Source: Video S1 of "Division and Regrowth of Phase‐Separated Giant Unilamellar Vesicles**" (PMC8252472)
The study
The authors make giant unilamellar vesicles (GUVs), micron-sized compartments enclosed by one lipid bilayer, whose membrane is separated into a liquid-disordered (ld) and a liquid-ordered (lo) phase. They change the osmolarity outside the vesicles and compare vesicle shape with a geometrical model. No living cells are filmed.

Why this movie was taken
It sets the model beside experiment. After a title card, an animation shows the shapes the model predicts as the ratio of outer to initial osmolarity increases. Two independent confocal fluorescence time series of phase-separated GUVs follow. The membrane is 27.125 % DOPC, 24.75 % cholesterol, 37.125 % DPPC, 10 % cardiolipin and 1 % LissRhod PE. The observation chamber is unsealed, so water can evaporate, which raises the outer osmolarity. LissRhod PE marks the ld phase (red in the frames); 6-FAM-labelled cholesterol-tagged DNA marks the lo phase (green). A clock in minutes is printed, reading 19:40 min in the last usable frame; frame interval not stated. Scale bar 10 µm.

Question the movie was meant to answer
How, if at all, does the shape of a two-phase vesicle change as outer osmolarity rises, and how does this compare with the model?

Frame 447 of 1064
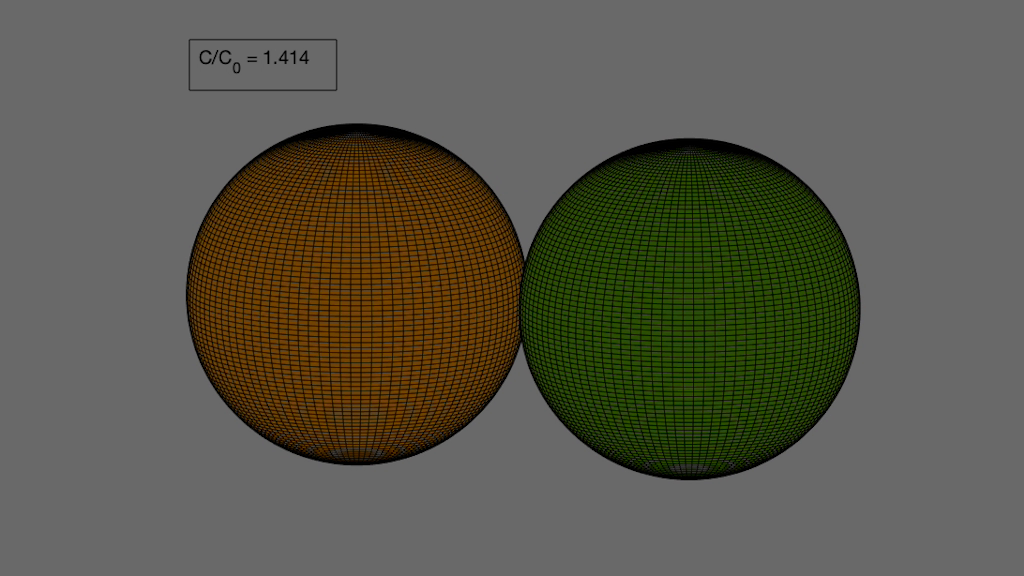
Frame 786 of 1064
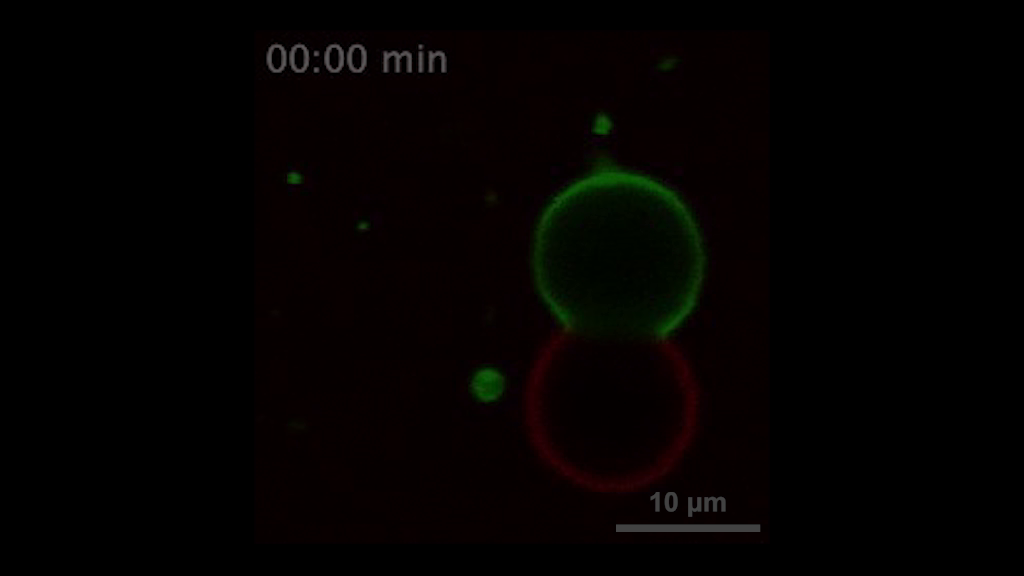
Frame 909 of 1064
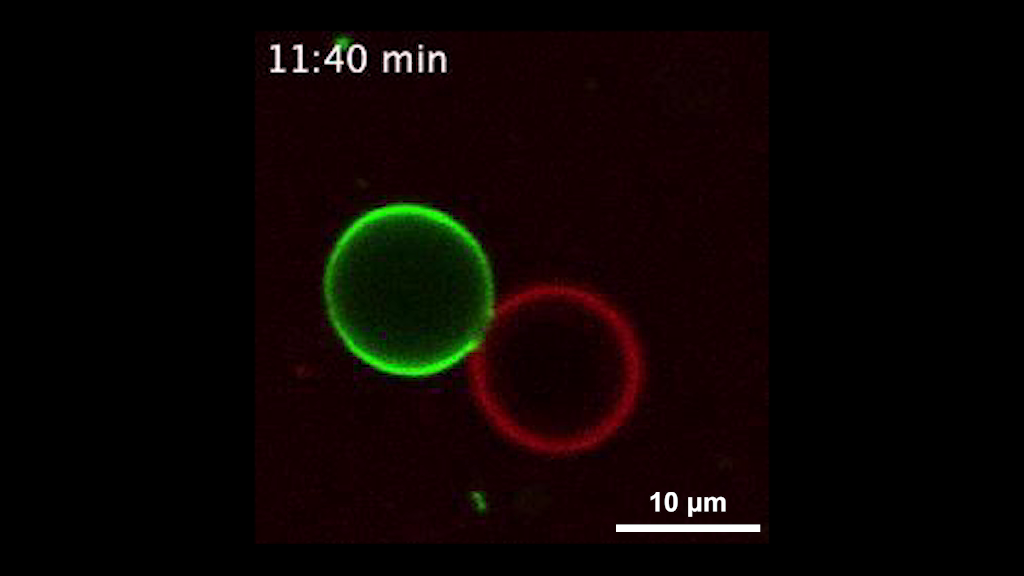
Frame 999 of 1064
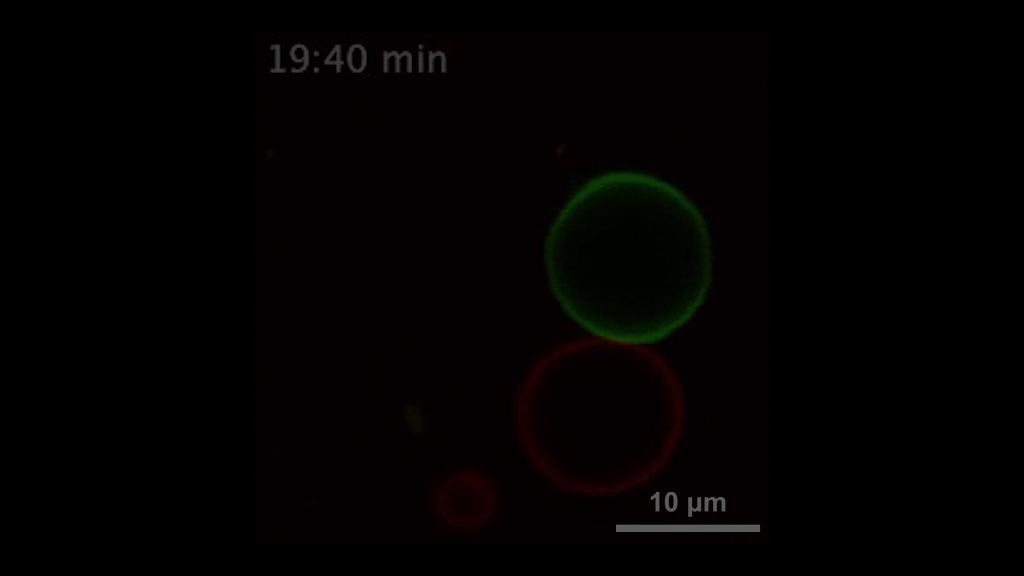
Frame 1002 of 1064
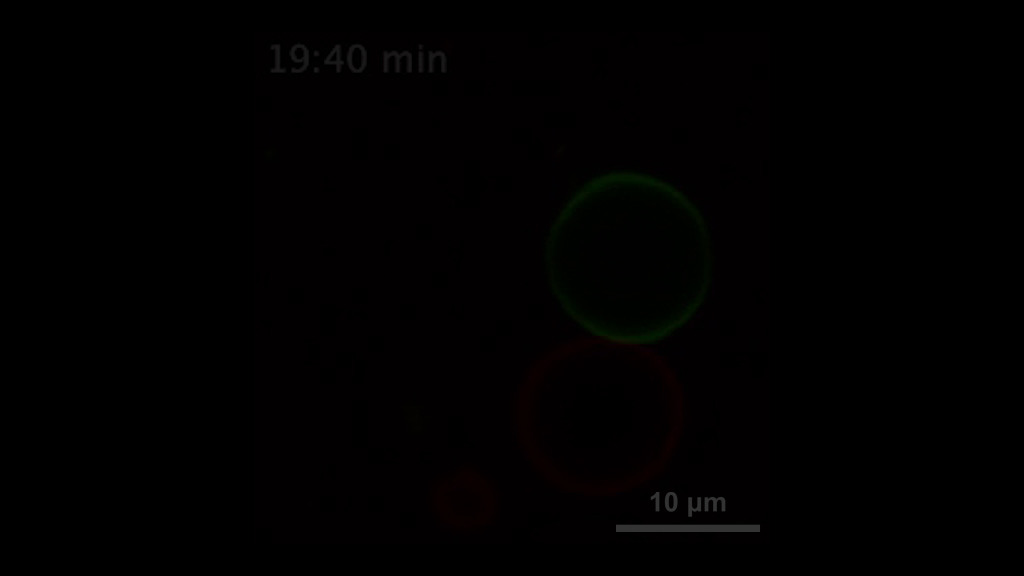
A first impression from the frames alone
Neck snaps shut about 80 s after a slow 29-minute constriction, far ahead of its shape-inferred osmotic path. Notes: the neck narrows 14.5 to 12.7 to 11.2 to 9.2 µm over 29:20, then to about 6 µm at 30:00 and nearly a point at 30:40, while the lo lobe trails a tube after a small two-phase vesicle meets it. Inference with equal caps of fixed area: C/C0 is about 1.02, 1.06 and 1.13 at the three slow stages, so the last stage needs about 1.13 to 1.41 in 80 s, roughly 25 times faster than the preceding minutes. At the volume implied for 29:20, two closed spheres would need about 16% more membrane, more than a small fusing vesicle should supply. So the lumen probably lost about a fifth of its volume abruptly, by a local osmolarity jump or by leakage through a transient pore opened by pulling, or the section is misleading. A pull alone adds no slack.

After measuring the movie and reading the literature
Sudden neck closure is probably a time gap
One vesicle seems to pinch in two within about a minute, but the paper prints its final picture as 45 minutes where the movie clock says 33, and the vesicle's position jumps as the volume drops, so most of the water was probably lost during time the clock does not count.

No microscope time stamps or lumen dye are available, so what follows separates seen from inferred. It concerns one event in one vesicle.

Seen: a vesicle, half liquid-disordered and half liquid-ordered, dries in an open chamber. Its neck narrows slowly from about 13.9 to 9.6 µm by 29:40, reads 6.75 µm at 30:00 and is closed in the fit at 30:40. Inverse reduced volume, standing for C/C0, creeps to 1.12 and then reaches 1.41. Volume falls 23-25 % by lobe fits, or 16 % by revolving the outline. In the outline measurement nearly all the loss falls before 30:00, and the neck then closes at almost constant volume. The reader's arithmetic holds on the printed clock.

The clock is doubtful. All three panels of Figure S3a match this vesicle. The 0.5 h panel matches 29:20; the 0.75 h panel matches 33:00 down to its tubes, inclusion and debris. Figure and movie thus differ by about eleven minutes over the last stage. The step into 30:00 has the largest displacement of 78 and the second largest rotation, the first background shift and the main volume loss. Vesicles were followed by hand with the stage. Inferred: time was lost here and a frame-counting clock did not show it.

Several results limit this. The figure's first panel is mirrored and its scale appears to differ from the movie's, so its labels may be loose. A neighbour's pull could also displace the vesicle. About two thirds of the inverse reduced-volume change comes after the suspected break, in a printed 40 s. With twelve extra minutes the rate remains about fivefold higher, and both separated lobes go on shrinking, 586 to 475 and 572 to 462 µm³. Further gaps, longer spacing, faster late drying, tube membrane returning or an off-centre section at 30:00 must contribute. I therefore put the gap as main cause at about 70 %.

A single pore should not drain both lobes after separation. The lo lumen shows no entry of outside signal, but this test is weak. The second vesicle of this movie closes gradually over about 6.5 min; the three other movies cannot test the point.

The paper shows the endpoint and tubes without reporting a snap. Evaporation tubes (PMC6081385) and neck closure on deflation (PMC10784401) are known. What remains is a caution against taking rates from this clip; raw time stamps would settle it.

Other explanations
1. Chamber-wide osmolarity jump or faster late drying, no missing time (about 15 %). For: both lobes keep shrinking; outside background rises; the paper says neighbours show similar stages; a different small neighbour looks tightly constricted at 31:00-31:20 while an earlier one is open at 29:20 (two vesicles only). Against: 0.75 h label. May add to the gap.
2. Pore leak opened by pulling (about 5 %). For: neighbour contact at 29:40, tube at 30:00, volume drop in the same step. Against: one pore does not explain both separated lobes shrinking later. Lo lumen shows no rise with the outside signal, but that signal is only a few counts and rises later, so this is a weak test.
3. Misleading section (about 7 %). For: measured area dips to 738 then rises to 840 µm², so the 30:00 section may be off centre or area sits in the tube. Against: low volume persists in all later frames.
4. Elastic snap of the neck with real timing (about 3 %). For: closure from 30:00 to 30:40 is at nearly constant volume. Against: it cannot remove the volume lost before.

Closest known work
PMC8252472 (source, opened): same vesicle and endpoint, labelled 0.75 h; no snap or clock conflict mentioned.
PMC6081385 (opened, passages), nearest independent paper: deflation by evaporation with spare area stored in inward tubes, as seen late here; differs in being charged GUVs without a division neck.
PMC10784401 (opened, passages): theory of two-domain vesicles closing to two spheres on osmotic deflation; I found no timing of such an event in the passages read.
PMC4197780 (abstract only): transient pores in phase-separating GUVs during swelling, not deflation.
Left as new: only the timing conflict between figure and movie, a caution about the data rather than biology.

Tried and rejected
Debris count as a marker of a cut: too noisy. Brightness flash at 33:40 as dye concentration: mostly a uniform offset. Green background as an osmolarity gauge: few counts, adjusted and compressed, used only to date a change. Step sizes after the break as a test of longer frame spacing: median 0.58 against 0.41-0.46 µm per scaled step, inconclusive. Neck timing in S2: out of focus. Simultaneous snapping of neighbours: different vesicles drift through.

